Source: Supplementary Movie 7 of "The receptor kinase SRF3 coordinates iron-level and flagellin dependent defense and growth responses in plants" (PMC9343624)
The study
The authors work on Arabidopsis thaliana seedling roots and ask how the receptor kinase SRF3 relates to root growth, iron homeostasis and immune responses when external iron changes or the bacterial peptide flg22 is added.

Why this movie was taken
It follows the activity of the promoter of IRT1, the major root iron transporter, after 5-day-old seedlings grown on iron-sufficient medium are moved to low-iron medium; a companion movie shows iron-sufficient medium. Three panels: left, bright field, and middle, green fluorescence, of a pIRT1::NLS-3xYPet root (nuclear-targeted yellow fluorescent protein made when the IRT1 promoter is active; the text calls it 2xYPet); right, red fluorescence of a different plant with pUBQ10::H2B-mSCARLET, a nuclear marker from a ubiquitin promoter, used as control. Keyence microscope, 2x objective. Methods give one image every 20 min for 16 h; the printed clock runs from 0 to 6 hours in the usable frames. No scale bar.

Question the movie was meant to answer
Does IRT1 promoter activity change over the first hours on low iron, and if so, when and where along the root?

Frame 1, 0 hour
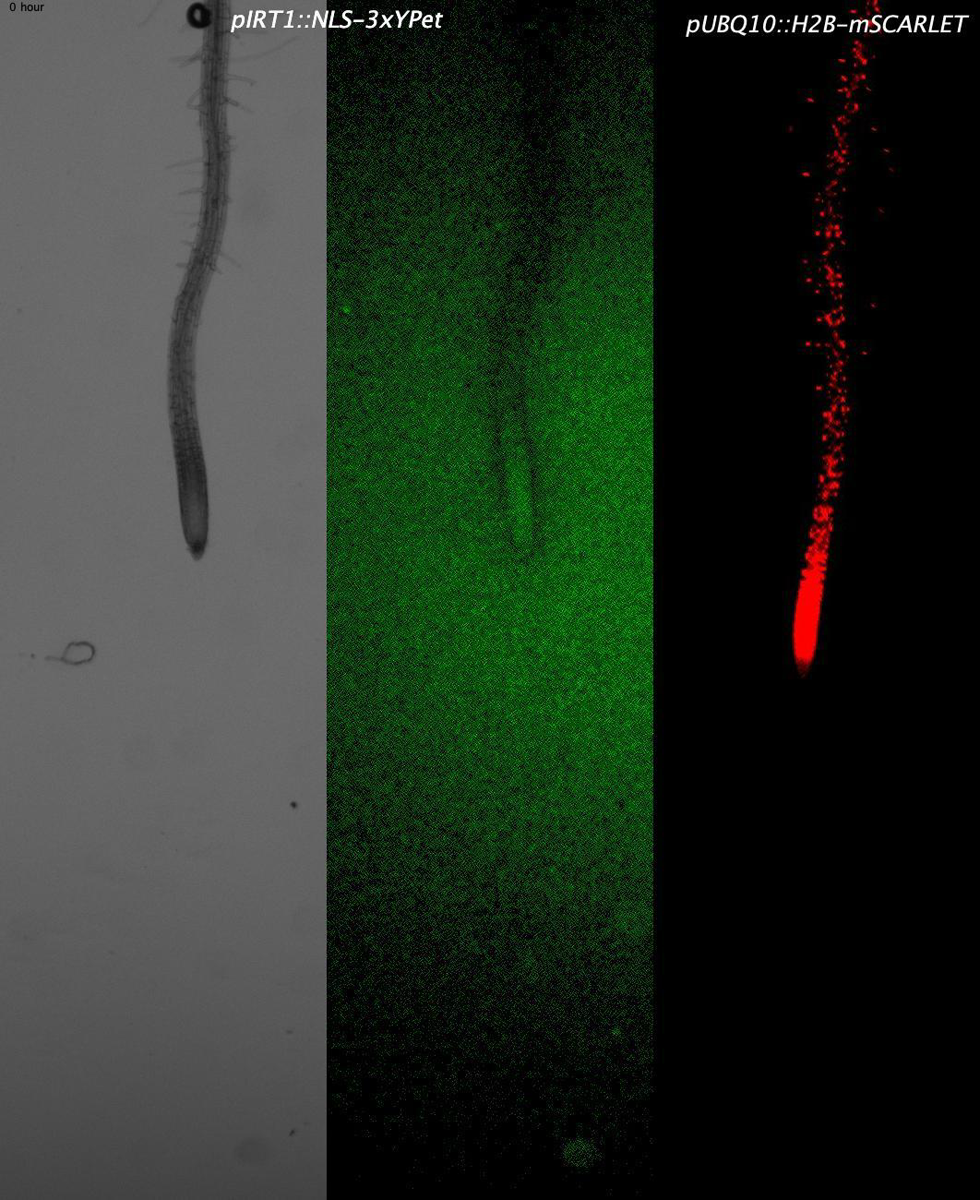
The Arabidopsis root tip makes new cells in its meristem, elongates them just behind it, then differentiates them into mature tissue, where epidermal cells grow root hairs. Iron enters mainly through the epidermis: ferric iron is reduced at the surface and IRT1 carries the ferrous iron inside. In other work, iron shortage switches IRT1 on through the transcription factor FIT and its bHLH partners, mostly in the epidermis of the differentiation zone, while adequate iron keeps it low. Here that control is tested by moving seedlings to low iron; YPet gathering in nuclei would report promoter activity, with a lag for transcription, translation and fluorophore maturation.

At the start the promoter is at or below detection: no YPet-labelled nuclei stand out, and the hair-bearing root appears only as a shadow against fluorescent medium. The faint, diffuse glow in the tip is not resolved into nuclei and is probably autofluorescence, though weak expression cannot be excluded. This fits a root still carrying the iron status of its former medium. In the control plant, H2B-mSCARLET nuclei pack the meristem and spread apart as cells elongate, with some lying out to the sides, probably in root hairs. Both roots look intact.

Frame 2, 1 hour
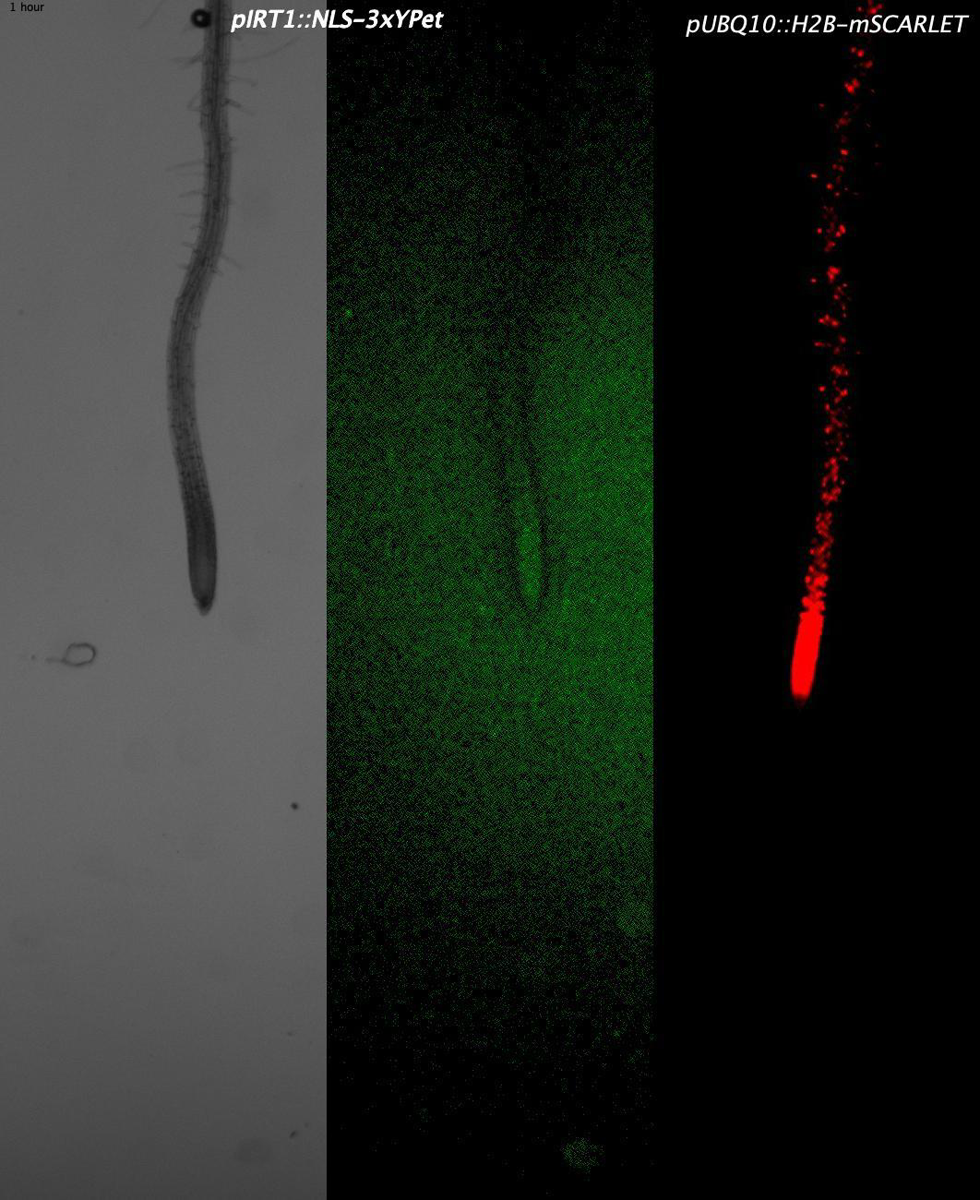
The root keeps growing after transfer, while its IRT1 promoter still gives no clear response. The reporter root's tip has advanced by roughly two root diameters in an hour, but the hair-bearing part has stayed in place. Extension is therefore confined to the region near the tip, where cells probably take up water into their vacuoles and lengthen as their walls loosen, pushing the meristem forward. The control root advances too, though less, so low iron has not halted growth in either plant.

No YPet-labelled nuclei appear in the elongation or hair zone. The diffuse glow has travelled with the tip and stands out slightly more, but the surrounding medium has dimmed, so this need not mean more YPet. Either the promoter has not yet been induced, perhaps because stored iron still suffices, or early transcripts have not yielded enough mature YPet. Some mSCARLET nuclei in the hair zone look fainter, more likely from focus or bleaching than nuclear loss.

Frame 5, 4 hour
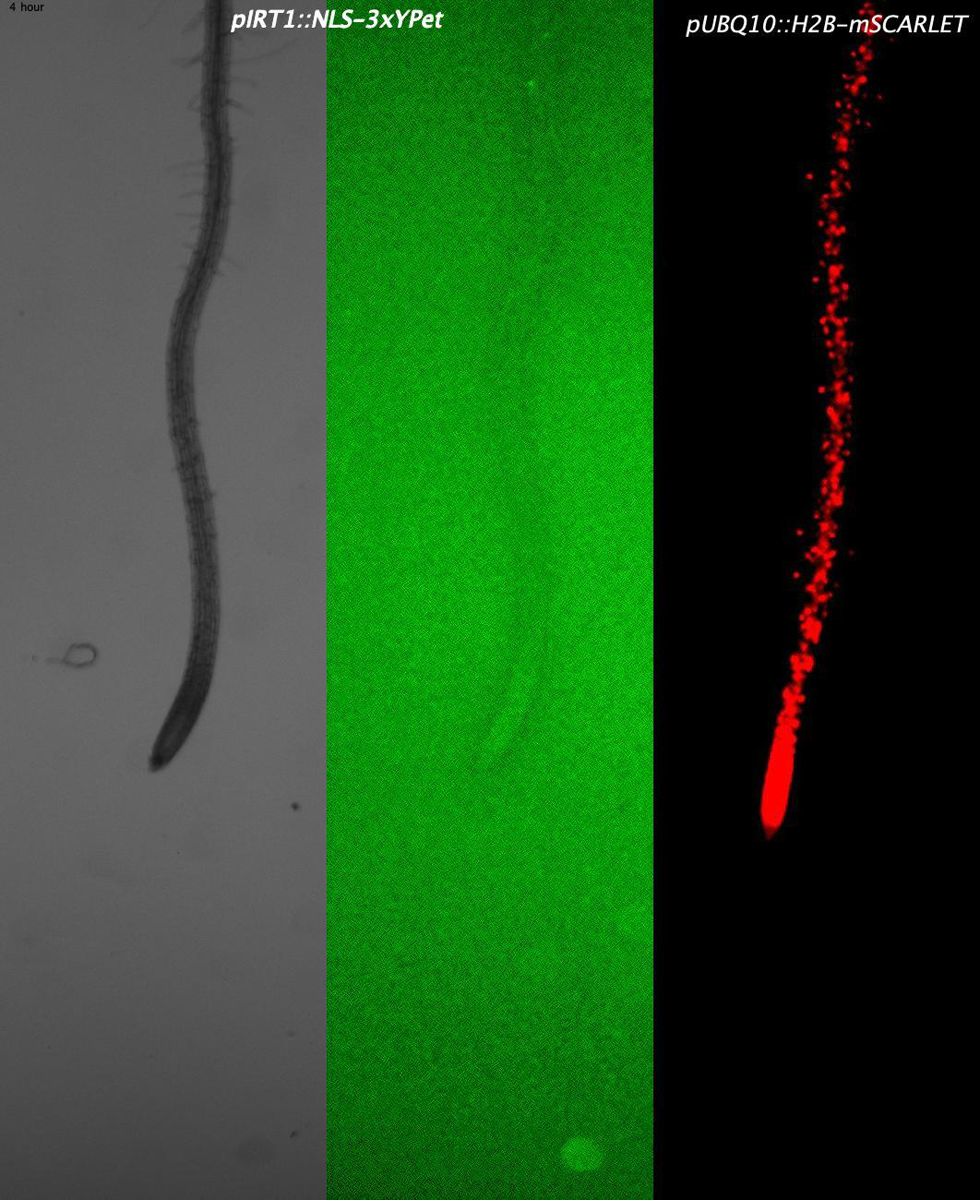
Four hours into low iron, one cell in the oldest visible hair-bearing stretch may be starting to express from its IRT1 promoter, while the rest of the root shows no YPet-labelled nuclei. A single bright point now stands out at the edge of that stretch, where nothing clear was present at 1, 2 or 3 hours. The off-root specks, by contrast, have been in place since the start, so a first expressing nucleus is more likely than debris, though one point is thin evidence. The overall green brightening includes the medium, so it does not report promoter activity. In most cells internal iron may still suffice, or YPet may lag behind transcription.

The root keeps growing and maturing. The reporter root's tip has advanced about five root diameters in three hours, at its earlier pace, and the control root about four-fifths as far. The reporter root began to bend within the second hour and its tip has turned by roughly 30 degrees, so cells on the outer flank have probably elongated more, through touch, gravity or ordinary waving.

Differentiation follows the tip: small bumps, probably new root hairs, appear on formerly smooth epidermis, and some control nuclei now lie outside the main file closer to the tip, as in emerging hairs. The control's mSCARLET nuclei are bright again, making the bleaching suggested earlier unlikely.

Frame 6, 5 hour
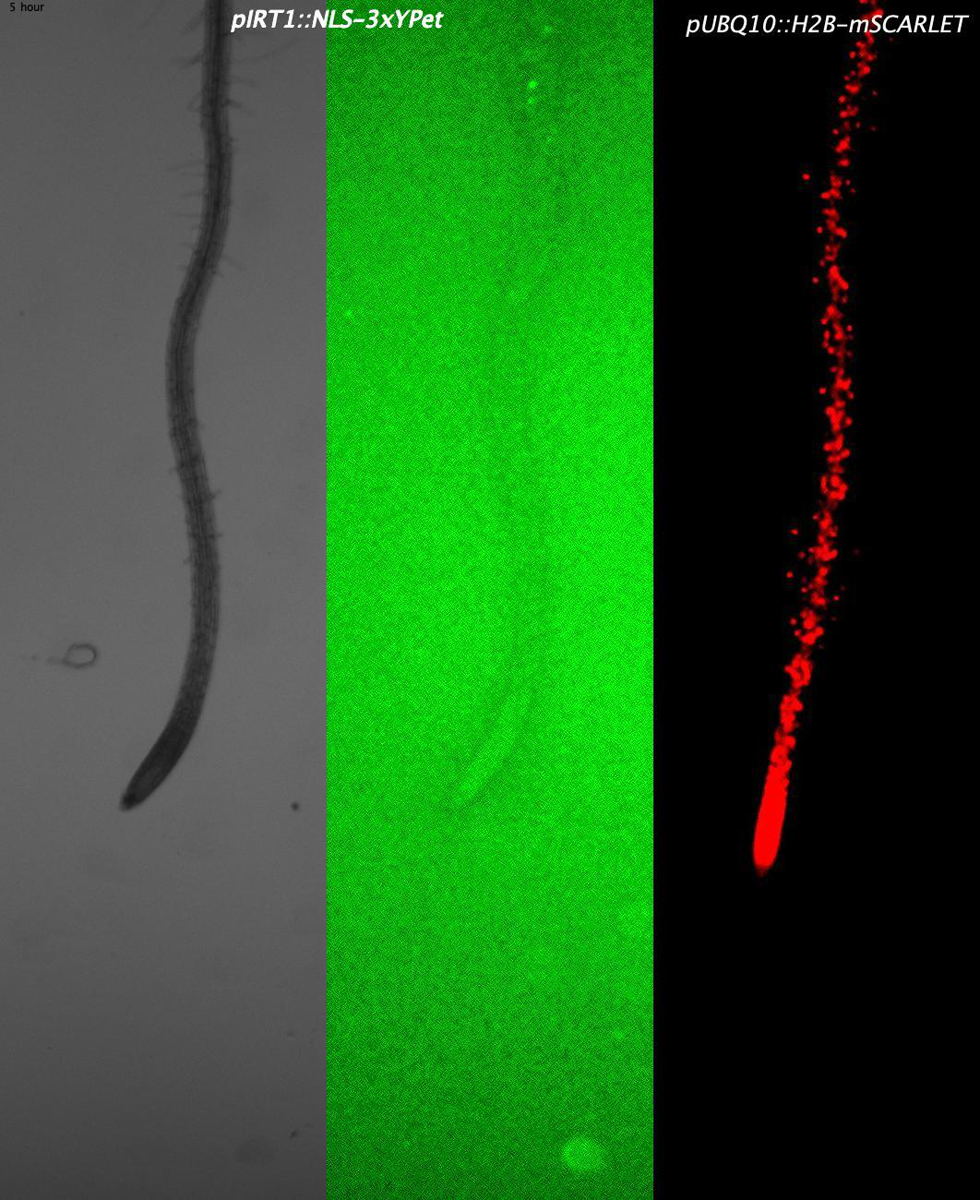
The first signs of IRT1 promoter activity are now appearing in the mature, hair-bearing root, well behind the tip. The bright point noted at 4 hours has stayed at the epidermal edge and is joined by a second just tipward of it and a third farther toward the shoot, with fainter points along the same stretch. The few specks off the root have been there since the start, whereas these points are new and confined to mature root, so they are probably YPet-labelled nuclei. The medium has brightened too, so a change in strength cannot be read from this frame. These few cells may have sensed falling iron first, or had more FIT activity, and made enough YPet after the expected lag. The elongation zone still shows no labelled nuclei, and the tip's diffuse glow remains unresolved.

Growth continues: the reporter root's tip advances about one and a half diameters in the hour, slightly less than before, and bends further sideways, so its outer flank is still elongating more. The control root also lengthens, somewhat less.

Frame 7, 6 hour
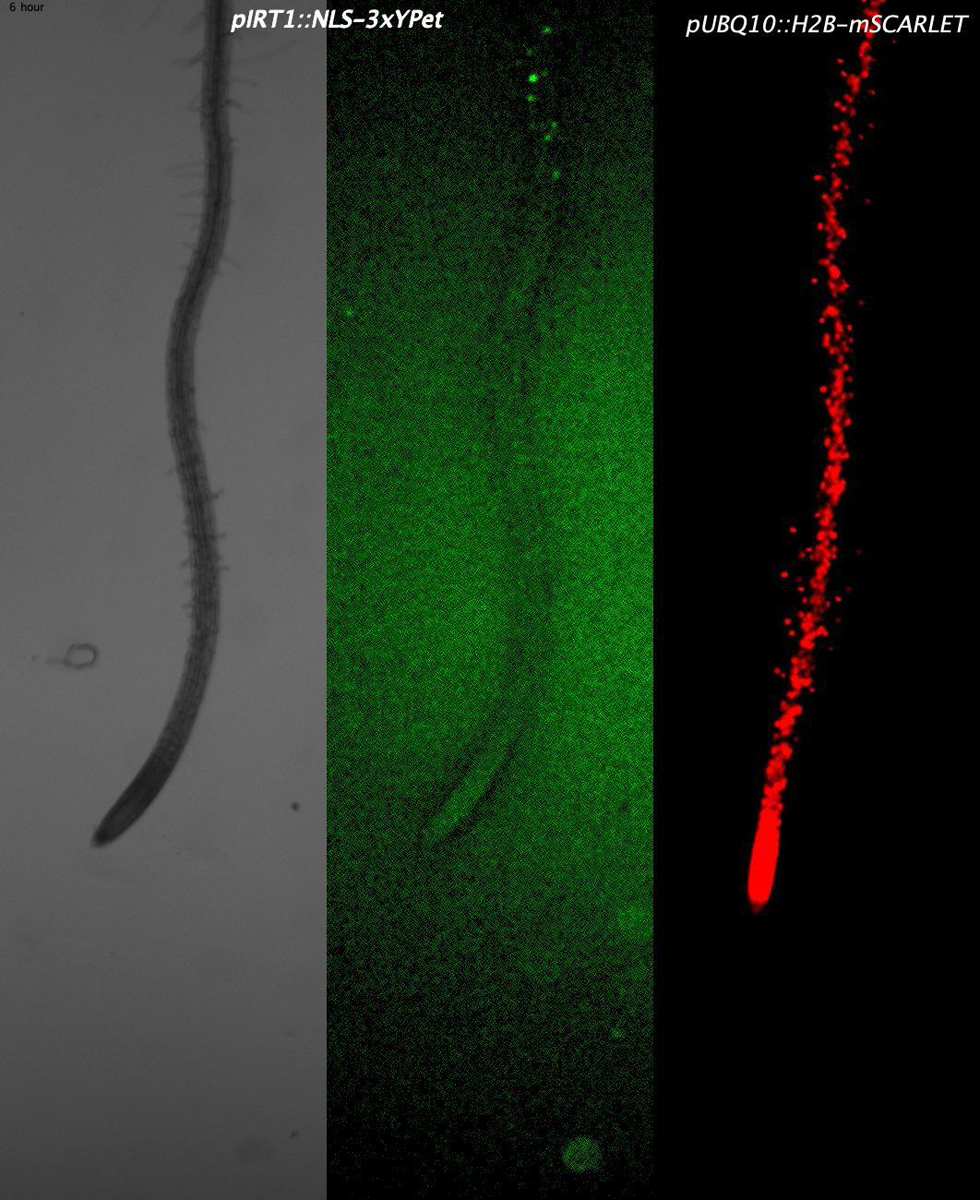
The IRT1 promoter is now active in a small group of mature root cells, about six hours into low iron. Seven clear points and one faint one, very probably YPet-labelled nuclei, lie within or along the edges of the oldest visible hair-bearing stretch. Those seen at 5 hours persist and others have joined them. The medium's glow has fallen, which helps to reveal faint nuclei, but unmasking is not the whole story: the nuclei roughly double in contrast or more, while fixed specks off the root gain much less. YPet is therefore probably still accumulating in cells that have switched on.

Activation is patchy: younger hair-bearing tissue and the elongation zone show no labelled nuclei, and the tip's glow is still diffuse. Older cells may have run short of iron first or held more active FIT with its bHLH partners; a shoot-derived signal is another possibility, since leaf iron status influences root IRT1 in other work (PMC4153440).

The reporter root's tip advances about one and a half diameters and the control slightly less, and the bumps that appeared by 4 hours have lengthened into short hairs, so early induction accompanies continued growth and differentiation.

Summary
The Arabidopsis root extends by elongating cells behind its meristem, while older epidermis forms hairs and takes up iron through IRT1. In other work, iron shortage activates IRT1 through FIT and its bHLH partners, mainly in the epidermis (PMC7067300). From 0 to 3 hours on low iron, no YPet-labelled nuclei stand out in the reporter root. One candidate nucleus appears at 4 hours in the oldest visible hair-bearing stretch, three are present at 5 hours, and seven or eight by 6 hours. Younger hair-bearing tissue and the elongation zone are still silent then. The delay probably combines falling cellular iron, transcription and YPet maturation, which the movie cannot separate. Meanwhile the reporter root grows about ten root diameters and the control root about eight. New hairs form on tissue that was still in the smooth growing tip region at transfer. The control's mSCARLET nuclei stay detectable throughout, so a general loss of nuclei or viability did not accompany the response.

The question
Yes, within limits. IRT1 promoter activity rises from 4 to 6 hours, first in scattered cells of the older hair-bearing root. Unmasking alone does not explain this: the medium is as dark or darker at 0 to 3 hours, yet shows no such points. The later frames of the file confirm the onset: labelled nuclei on the root increase to about 15 at 8 hours, 50 at 12 and 80 at 16, and their front moves from about 21 to 12 root diameters behind the tip. The meristem and elongation zone never show labelled nuclei. In the iron-sufficient companion no nuclei appear in the root over 16 hours, including frames with similar background, so transfer or ageing alone is an unlikely cause. Limits remain: there is one reporter root per condition, the display varies between frames, bright medium at 4 and 5 hours blurs the exact onset, and tissue beyond the field may have responded earlier.

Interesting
First, induction spreads from older to younger tissue and does not follow hairs. At 6 hours fresh hairs nearer the tip are silent, while the nearly hairless stretch between old and new hairs gains YPet nuclei from about 8 hours, as hairless as before. Cell age, iron stores or shoot signals could set the order; leaf iron status influences root IRT1 in other work (PMC4153440). Confidence is high for the pattern, low for the cause. Whole-root confocal imaging with cell-type markers, plus shoot removal or split-root assays, would test it.

Second, in the control root, a few mSCARLET nuclei beside the young hair zone shift steadily outward from 4 to 6 hours. They are probably moving into growing hairs, as is known for Arabidopsis (PMC13596882), suggesting that hair growth continues after transfer. Confidence is moderate to high; a membrane marker and mild actin inhibition would test it.

Third, the reporter root's tip starts to bend by 2 hours, reaches nearly 40 degrees at 6 hours, and returns to its first direction by about 13 hours. The control root and the iron-sufficient reporter root also change course and come back, so ordinary waving or gravity correction is more likely than an iron effect. Confidence is high for the bend, moderate for this reading. Replicates on both media with an auxin reporter and known plate orientation would help.

